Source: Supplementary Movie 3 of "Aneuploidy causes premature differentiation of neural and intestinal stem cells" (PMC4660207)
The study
The authors use fly mutants to ask how an abnormal chromosome number affects stem cells and tissues, mainly in the larval brain.

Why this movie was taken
It is part of the basic description of mitosis in SakOE,mad2 neuroblasts (neural stem cells). Sak (the fly Plk4) is overexpressed, which gives extra centrosomes, and the spindle checkpoint protein Mad2 is missing. Mid third-instar larval brains were dissected and filmed live by spinning disc microscopy (60x objective; z-stacks of 10-30 µm in 1 µm steps, every 30 or 60 s; which interval applies here is not stated). Red: histone H2B-RFP, chromosomes. Green: tubulin-GFP, microtubules and the mitotic spindle. Top panel: merge; bottom left: histone-RFP alone; bottom right: tubulin-GFP alone, both in grey. No clock is visible in the first frame; the last reads 26:00, probably min:s. No scale bar is visible.

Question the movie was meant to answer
How do the spindle and chromosomes behave when a neuroblast of this genotype goes through mitosis?

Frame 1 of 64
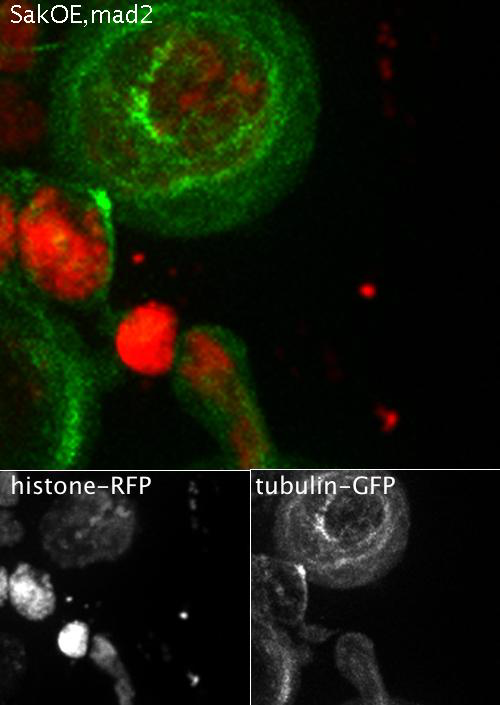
The large round cell is almost certainly a neuroblast, a neural stem cell that normally divides asymmetrically: two centrosomes organise a bipolar spindle, and division renews the stem cell and buds off a small ganglion mother cell. Mad2 normally helps hold back anaphase until every kinetochore is attached to microtubules. Here Sak overexpression is expected to supply extra centrosomes, which can make a spindle multipolar, while loss of Mad2 removes the brake that would buy time to cluster the poles and correct attachments. The movie therefore asks whether the spindle becomes bipolar, and the chromosomes align, before anaphase begins.

The neuroblast has not yet built a spindle. Its nucleus still largely excludes tubulin-GFP, and its histone-RFP is faint and patchy with a few denser clumps, which suits late interphase or early prophase. Microtubules are concentrated around the nucleus, most strongly in an irregular band along one side. That band could be several centrosomes nucleating microtubules together, but without a centriole marker they cannot be counted.

Smaller neighbours with dense chromatin are probably ganglion mother cells or neurons. One compact, uniformly intense histone body with almost no tubulin may be a dying, pyknotic cell. Part of another large cell, perhaps a second neuroblast, lies nearby.

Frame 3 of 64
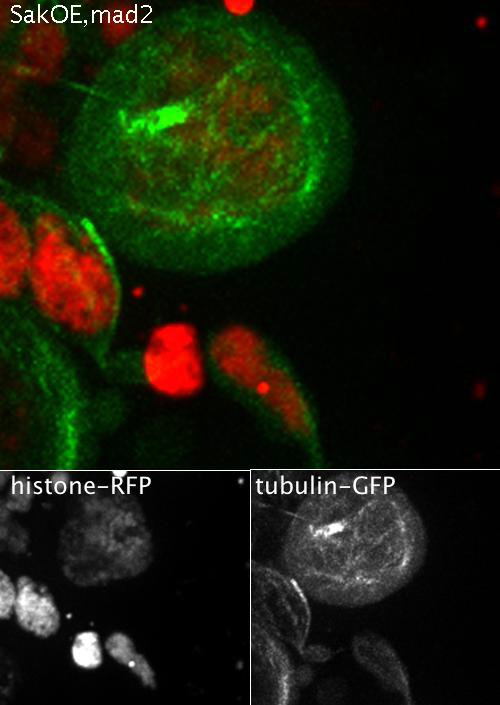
The neuroblast is gathering its microtubule-nucleating activity into one dominant site, as expected when centrosomes mature on entry into mitosis. The irregular band beside the nucleus has become a shorter, much brighter rod with a weaker extension toward the cortex. Mature centrosomes recruit more γ-tubulin and so nucleate more microtubules. The elongated shape would fit several Sak-induced centrosomes lying together, though a single microtubule bundle, or a change in the plane sampled as the tissue drifts, could also contribute.

No opposing pole is evident, so there is still no spindle. Chromatin remains faint and patchy, without distinct condensed chromosomes, which keeps the cell at early prophase at the latest. Tubulin now shows fine strands across the nuclear region, but a microtubule shell persists around its far side; the strands probably run over the nuclear surface, and envelope breakdown cannot be claimed.

The compact histone body remains dense and tubulin-poor, still consistent with a pyknotic cell.

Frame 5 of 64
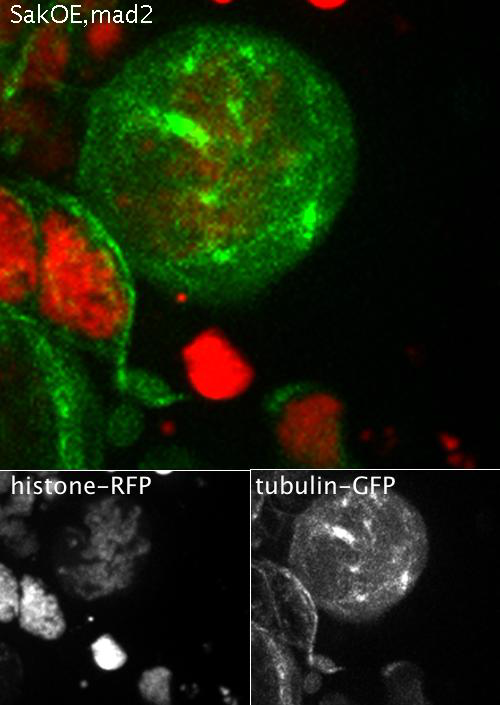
The neuroblast is now entering mitosis with several microtubule-organising sites instead of two. Its histone-RFP has resolved from diffuse patches into thick, tangled threads, so the chromosomes are condensing. Tubulin-GFP has brightened at about half a dozen separate sites around and over the chromatin: the rod persists, a focus near the opposite cortex, faint one frame earlier, has become strong, and smaller spots have appeared between them. This corrects my reading that nucleation was gathering into one dominant site.

The simplest explanation is that Sak-induced extra centrosomes are maturing together as mitotic kinases rise. Some spots could instead be microtubules nucleated near chromatin, or centrosomes newly in the sampled plane; a centriole marker would be needed to tell.

The microtubule shell around the nucleus has broken up and the cell looks rounder, which fits late prophase or envelope breakdown, though the moment of breakdown is not clear. No spindle axis exists yet.

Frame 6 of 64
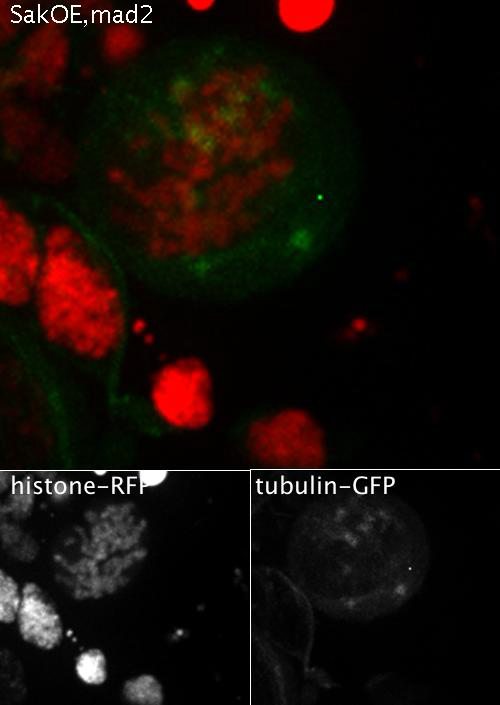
The neuroblast is condensing its chromosomes further while its microtubule-organising sites remain scattered. Histone-RFP now shows separate, sharper rods with arms jutting from the edge of the mass, as expected when condensin compacts chromatin through prophase. The chromosomes still fill roughly the whole nuclear area, with no plate, so microtubules have not visibly begun to align them. There seem to be many arms for a fly cell with eight chromosomes, which might mean extra chromosomes, but they cannot be counted here.

Tubulin foci persist on both sides of the chromatin: two near one side of the cortex and a cluster over the opposite half of the chromosomes. The earlier rod is now shorter and patchier; extra centrosomes may be separating, or the focal plane may have shifted. Tubulin-GFP is dimmer in neighbouring cells too, so this is probably a change in display scaling rather than microtubule loss. Envelope breakdown remains unresolved, and no spindle axis has formed.

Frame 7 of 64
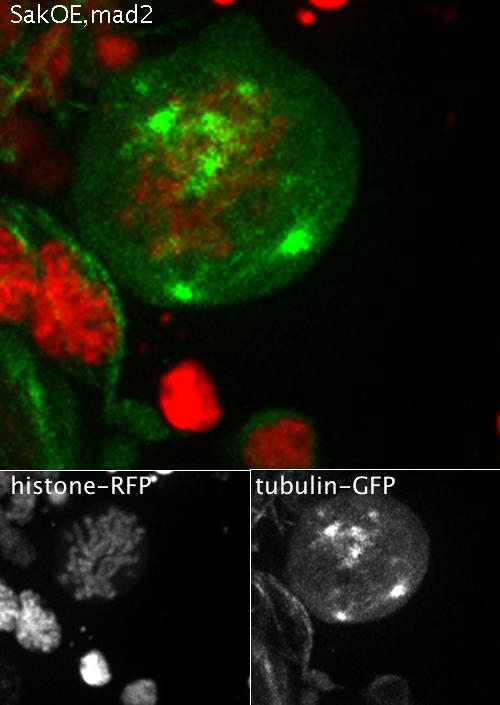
The neuroblast still has several active microtubule-organising sites, and some are beginning to interact. Two compact tubulin foci lie beneath the cortex on one side of the chromosomes, with faint fibres running from the larger towards the smaller. Across the cell, one strong focus and a more ragged cluster lie beside and over the chromatin, with weaker spots at its edge. The fibres could be asters overlapping, a step towards clustering, but the two foci have not clearly moved together.

Tubulin-GFP has also brightened in neighbouring cells, supporting a display-scaling cause for the previous dimming, so this is not a burst of nucleation.

Histone-RFP now resolves into many distinct curved rods, consistent with continuing condensation and strengthening the suspicion of extra chromosomes. They remain scattered, without a plate. Diffuse tubulin now covers much of the nuclear area, which would fit envelope breakdown, but signal from above or below could look the same.

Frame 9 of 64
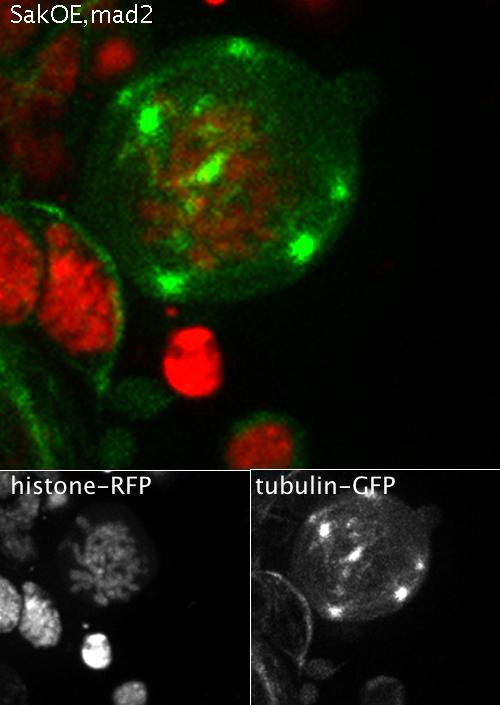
The neuroblast is spreading its microtubule-organising sites around the cell, not drawing them together. The two cortical foci whose fibres I read as possible clustering are now about a tenth farther apart, and that bridge has faded. A new focus has appeared and strengthened beneath the cortex near one of them, and another has become distinct at a separate cortical site, giving at least six foci. Overexpressed Sak makes extra centrosomes likely, with asters probably pushing or being pulled apart, though some foci may have only entered the sampled plane.

The ragged tubulin over the chromatin has meanwhile condensed into one compact focus, then a short rod. This could be centrosomes gathering on the nuclear surface, chromatin-nucleated microtubules, or one bundle seen obliquely.

Short tubulin streaks appear among the chromosomes, but microtubules lying over the nuclear envelope would look the same. The printed clock has not started, and in the wild-type and Sak-only movies of this study it starts when tubulin first floods the nucleus. The cell is therefore probably still in late prophase, its chromosomes forming a slightly tighter mass with no plate or spindle axis.

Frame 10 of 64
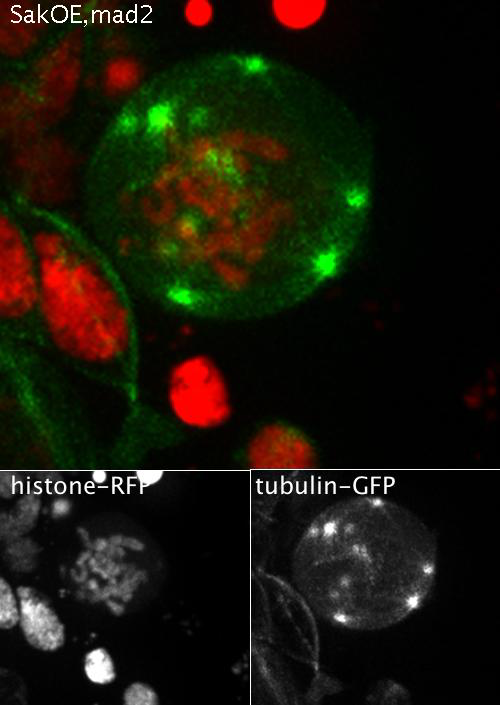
The neuroblast is probably still in late prophase, with its microtubule-organising sites dispersed and its chromosomes compacting further. Histone-RFP now shows thicker, better separated rods with clear gaps between them, as expected from continued condensin-driven shortening. The rods point in many directions and form no plate, so no pair of poles has yet imposed an axis on them, and no clock yet marks envelope breakdown.

The strong cortical foci keep roughly the same spacing, including the close pair on one side, so they have neither clustered nor clearly spread further. They are probably centrosomes held near the cortex by their astral microtubules, without robust fibres yet linking them to chromosomes.

The compact tubulin rod over the chromatin has given way to several weaker spots, which weakens my reading of local gathering there. A change in the sampled plane could also hide the rod, so it need not have disassembled. The histone bodies beside the cell have only drifted back into the field sideways and are not evidence for such a change. The cell outline is now smoothly circular, its faint flank bulge gone, consistent with mitotic rounding.

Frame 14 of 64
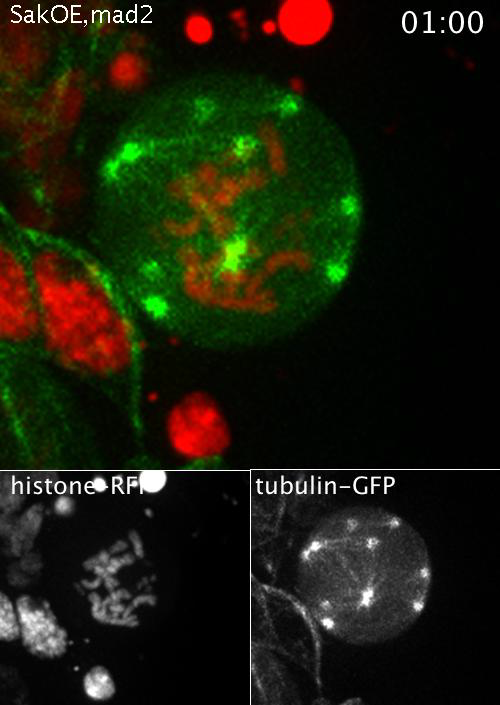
The neuroblast's microtubules have reached in among its chromosomes, and several poles are starting to compete for them. A strong tubulin focus now sits inside the chromosome mass, built from short streaks over the last minute, with fine fibres radiating from it. A second inner focus is joined by a fibre bundle to the paired foci at the cortex. These are probably centrosome asters capturing chromosomes and linking to one another, though chromatin-nucleated microtubules could contribute to the central focus.

The chromosomes have opened into an irregular array of separate rods curving around that focus, with one rod lying apart. This fits release from the nucleus and pulling in several directions, with no plate yet.

The clock starts two frames before this one and advances 30 s per frame. In the wild-type and Sak-only movies of this study, zero is the frame in which tubulin first floods the nucleus, so it very probably marks envelope breakdown here too. That puts the cell one minute into prometaphase. About nine foci remain dispersed, so clustering has not produced a bipolar axis.

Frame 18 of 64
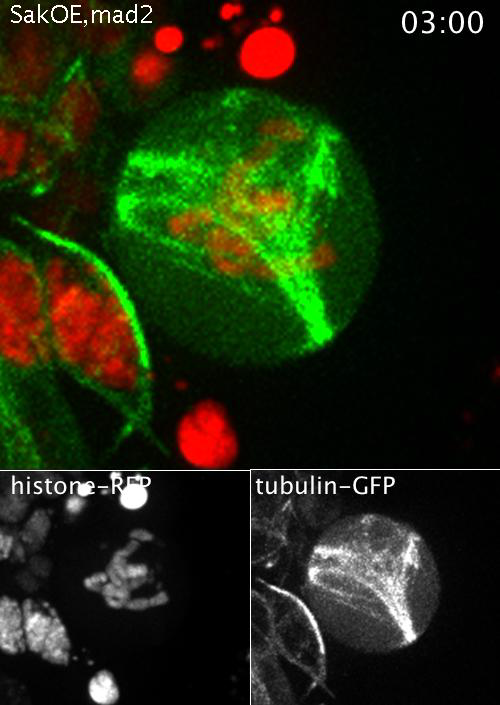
The neuroblast has assembled a multipolar spindle, clustering some of its poles but not resolving them into two. Dense fibre bundles now converge on one strong pole, a close pair across the cell and a fourth, ragged pole, with a weaker focus between; about nine foci have become four or five. The two foci near the neighbouring cell and the pair on the opposite flank are no longer distinct, probably drawn into larger poles by minus-end motors such as Ncd and dynein, although some may have left the sampled plane.

The focus inside the chromosome mass moved steadily outward to the cortex and seems to have become the strongest pole. That favours a centrosome over the chromatin-nucleated origin I kept open.

The chromosomes have shortened, thickened and gathered where the bundles meet, but form a branched array with arms pointing towards different poles, as expected if kinetochores are pulled along several axes. They form no single plate, and anaphase has not begun.

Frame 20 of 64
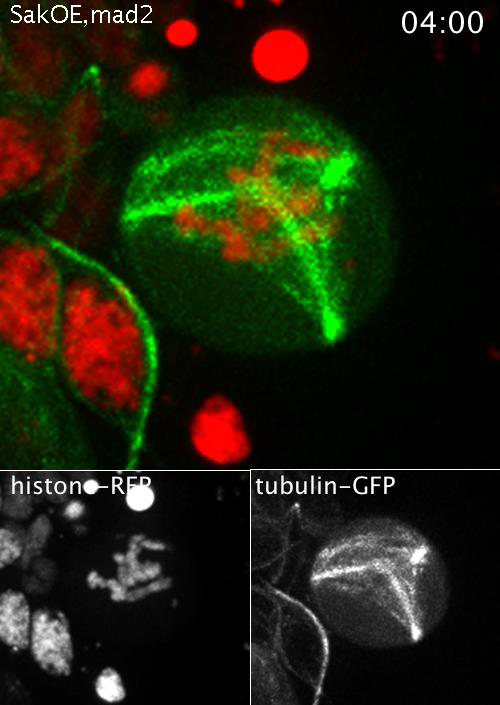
The neuroblast is strengthening a multipolar spindle around three dominant poles, still without resolving it into two. The formerly ragged pole has drawn into a compact, intense focus over the last 30 s, as expected if minus-end motors gather loose fibre ends or several centrosomes there, although a change in sampled plane could add to its brightness. One member of the pair across the cell now sends a tight bundle into the chromosome mass, where it meets the bundle from the strongest pole at an angle. Its partner has dimmed into a curved band of fibres leading towards the compact pole. The two have not clearly merged, so a minor fourth pole probably persists.

The chromosomes remain a branched, comb-like array with rods pointing towards different poles. Probably some kinetochores are attached along competing axes, preventing a single plate. Sisters have not visibly separated; without Mad2, the cell is unlikely to wait long for those attachments to be corrected.

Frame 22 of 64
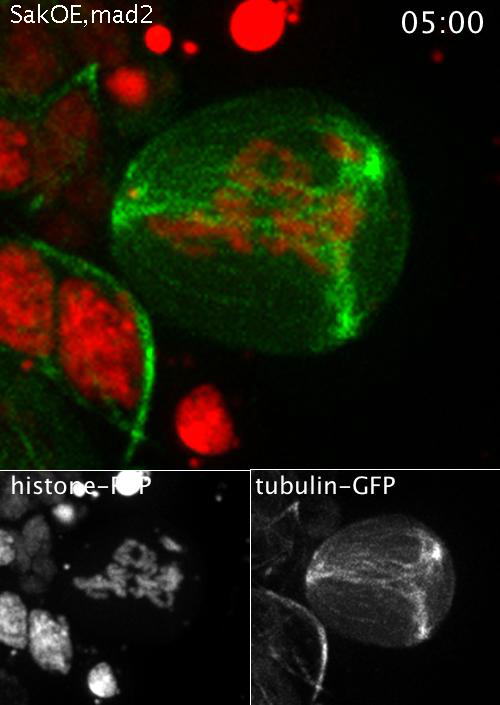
The neuroblast has probably just begun anaphase, without ever forming a metaphase plate. In the last 30 s its compact, branched chromosome array opened abruptly into thinner, more numerous rods. One rod now lies apart beside the compact pole, while others extend towards the pole across the cell. Sister separation by separase would explain this sudden thinning and spreading; a changed focal plane or continued prometaphase pulling could mimic it, so poleward movement must confirm it. The small histone dot beside the pole across the cell could be a fourth chromosome or debris.

The three dominant poles persist, but their links have changed. The pole that emerged from the chromosome mass had sent its main bundle into the chromosomes; that bundle now runs mainly towards the compact pole, which has become the brightest. This places these two on one side facing the third. Motors and crosslinkers may be turning the tripolar spindle into a roughly two-sided one, though the two poles have not merged. The cell has also lengthened by nearly a tenth across to the third pole, as expected in early anaphase.

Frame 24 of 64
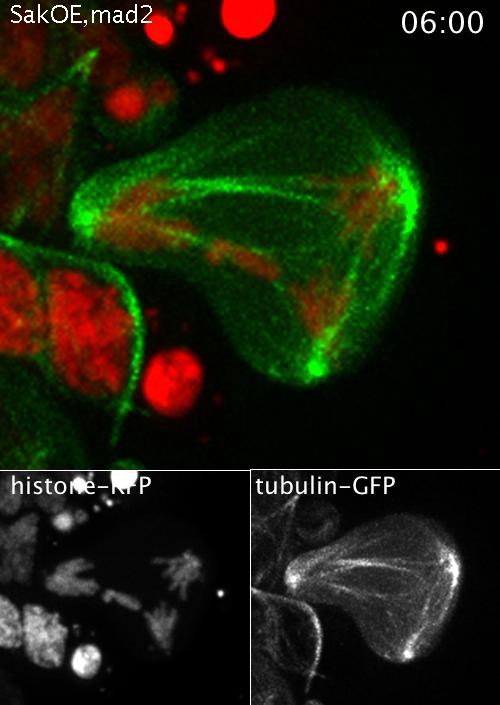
The neuroblast is in tripolar anaphase, dividing its chromosomes among three poles. Within 30 s the branched array split into three groups, and by 06:00 each had drawn up to its own pole with arms trailing behind. This poleward movement confirms the anaphase onset I suspected. It also corrects my two-sided reading: the two poles I thought might act together have moved farther apart, each with its own chromosomes. Pole clustering was therefore incomplete when separase was probably activated, and without Mad2 the cell had little means to wait.

One or two chromosomes lag between two of the poles, in line with thin microtubule bundles. Merotelic attachment, with one kinetochore pulled towards both poles, would explain this; poor attachment is also possible. The three groups are unlikely to hold complete chromosome sets.

The cell has elongated, and the cortex facing the laggard has gone from flattened to concave, probably an early cleavage furrow driven by RhoA and myosin. No matching indentation is clear between the other pole pairs.

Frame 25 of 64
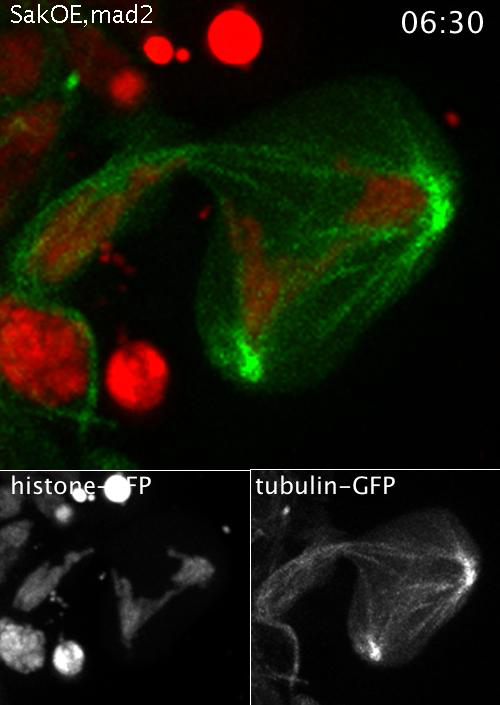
The neuroblast is cutting itself between one pole and the other two, so cytokinesis is following only part of its tripolar spindle. In 30 s the shallow indentation facing the laggard became a deep cleft, leaving one lobe joined to the rest by a narrow neck. This supports my reading of a furrow, probably RhoA-driven actomyosin contraction, and ingression is strongly one-sided. A plane shift may exaggerate its speed and could explain that lobe's dimmed pole.

Microtubules from the large lobe converge through the neck, where the isolated group trails a chromatin tail that the furrow could trap. The separate laggard is gone; a long arm now extends from the nearest group along the cleft, so it probably joined that group.

The other two groups still share cytoplasm, with microtubules between their poles but no furrow. A thin chromatin strand now appears to link them, perhaps stretched or incompletely separated arms. If this holds, one daughter would inherit two groups.

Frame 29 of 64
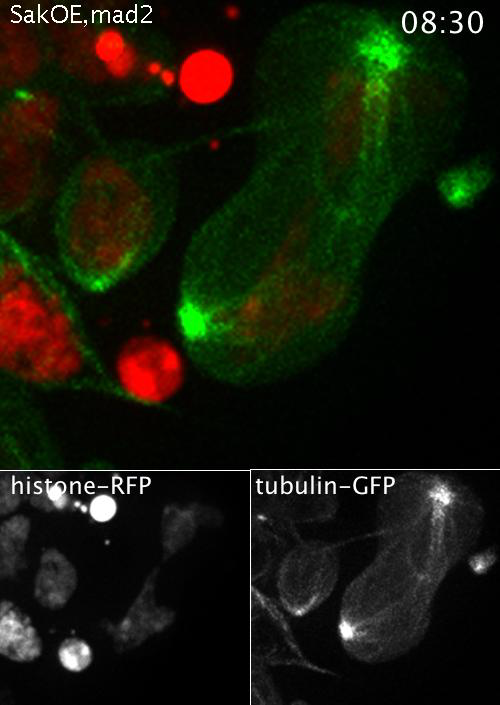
The neuroblast now appears to be starting a second division of its larger lobe, so it may yield three cells. By 07:00 the first neck had narrowed out of view. A thin tubulin thread now joins the isolated lobe to the large one, probably an intercellular bridge packed with leftover spindle microtubules, so final abscission need not have occurred. The lobe has rounded up, and its chromatin tail has drawn into an oval, more diffuse mass, making trapping by the furrow unlikely and fitting telophase decondensation.

The large lobe changed mainly after 07:30: it elongated along its remaining two poles and by 08:30 had a waist between them. Microtubules running from one pole to this waist probably form a midzone that recruits RhoA activators, later than at the first site. This weakens my expectation that one daughter would keep two groups, although furrows can regress. Chromatin still tapers towards the waist from both sides, so a bridge may lie in the furrow's path.

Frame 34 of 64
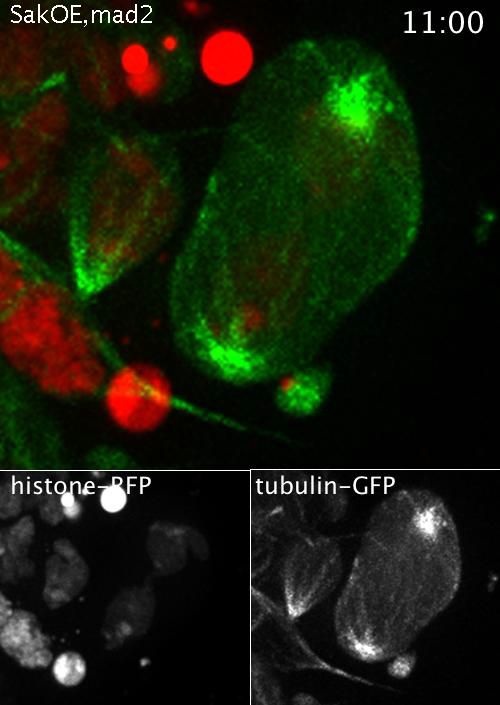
The neuroblast's second furrow has failed, so its larger lobe is becoming one cell with two nuclei. The waist stayed about a fifth narrower than the smaller lobe from 08:30 to 09:30, was already reopening at 10:00, and left only shallow dents by 10:30. This reverses my reading that three cells might form and restores the expectation that one daughter keeps two chromosome groups.

The microtubule bundle crossing the waist was strong at 09:00 and had faded by 09:30, leaving loose fibres between the poles. The waist opened mainly after that, but the two changes lie within about a frame of each other. In other fly neuroblasts, midzone Pebble sustains furrow ingression through Rho1 (PMC10238489), so a midzone too weak to do this is plausible but not shown. A thin chromatin strand linked the two groups for most of this time, so a bridge could have blocked closure instead.

Both groups are rounding up and becoming diffuse, as expected when nuclei re-form, though the lower one keeps a few dense spots. Its pole has spread into an arc along the cortex, perhaps several centrosomes separating as mitosis ends. The smaller daughter, with one nucleus and a pole at its tip, is still tied on by the thin tubulin thread.

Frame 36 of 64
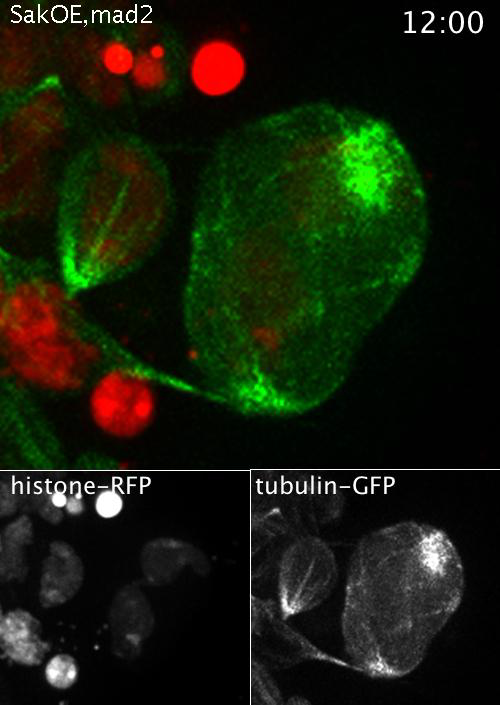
The undivided neuroblast is relaxing out of mitosis as a binucleate cell. It has become shorter and rounder over this minute, the shallow dents have not deepened again, and its two chromatin groups lie closer together. Once furrow contraction and spindle elongation stop, cortical tension should pull an elongated cell back towards a sphere. This further supports furrow failure.

Both groups remain pale and diffuse, as expected for re-forming nuclei. The lower one keeps its dense spot, while the upper one is stretched into a crescent beside its pole, perhaps because laggards or a trailing arm were packaged into a lobe. A faint chromatin link may persist between them.

The upper pole has loosened from a compact focus into a broad, grainy cloud, probably several centrosomes separating, while the lower one has weakened. Wild-type neuroblast centrosomes also differ in interphase activity, but that link is a guess here. The tubulin-rich process now touching the lower cortex was already present, so it is probably a neighbour's process, not a bridge.

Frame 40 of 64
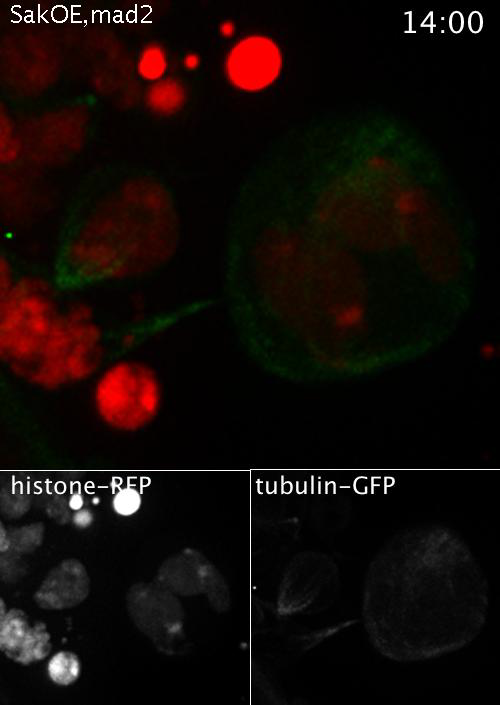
The undivided neuroblast has almost finished returning to interphase as one binucleate cell. Its last dents smoothed out within the first minute and it is now nearly spherical, so the failed furrow has left no lasting constriction. The two nuclei have swollen, as expected when chromatin decondenses and nuclear import resumes, and they now touch. Whether their envelopes have joined is not resolved. The crescent-shaped nucleus keeps its side lobe.

Each nucleus now shows a dense spot on the side that faced its pole. This suggests pericentromeric heterochromatin, still clustered where centromeres led the way in anaphase, a better explanation than a few chromosomes slow to decondense.

The lower pole spread into a weak cortical arc, while the upper cloud faded gradually. The abrupt tubulin drop at 14:00 affects neighbours too, so it is mostly display scaling. However, the upper cloud now looks dimmer than the small daughter's pole, having matched it 30 s earlier; centrosomes may be shedding γ-tubulin, or may have left the sampled plane.

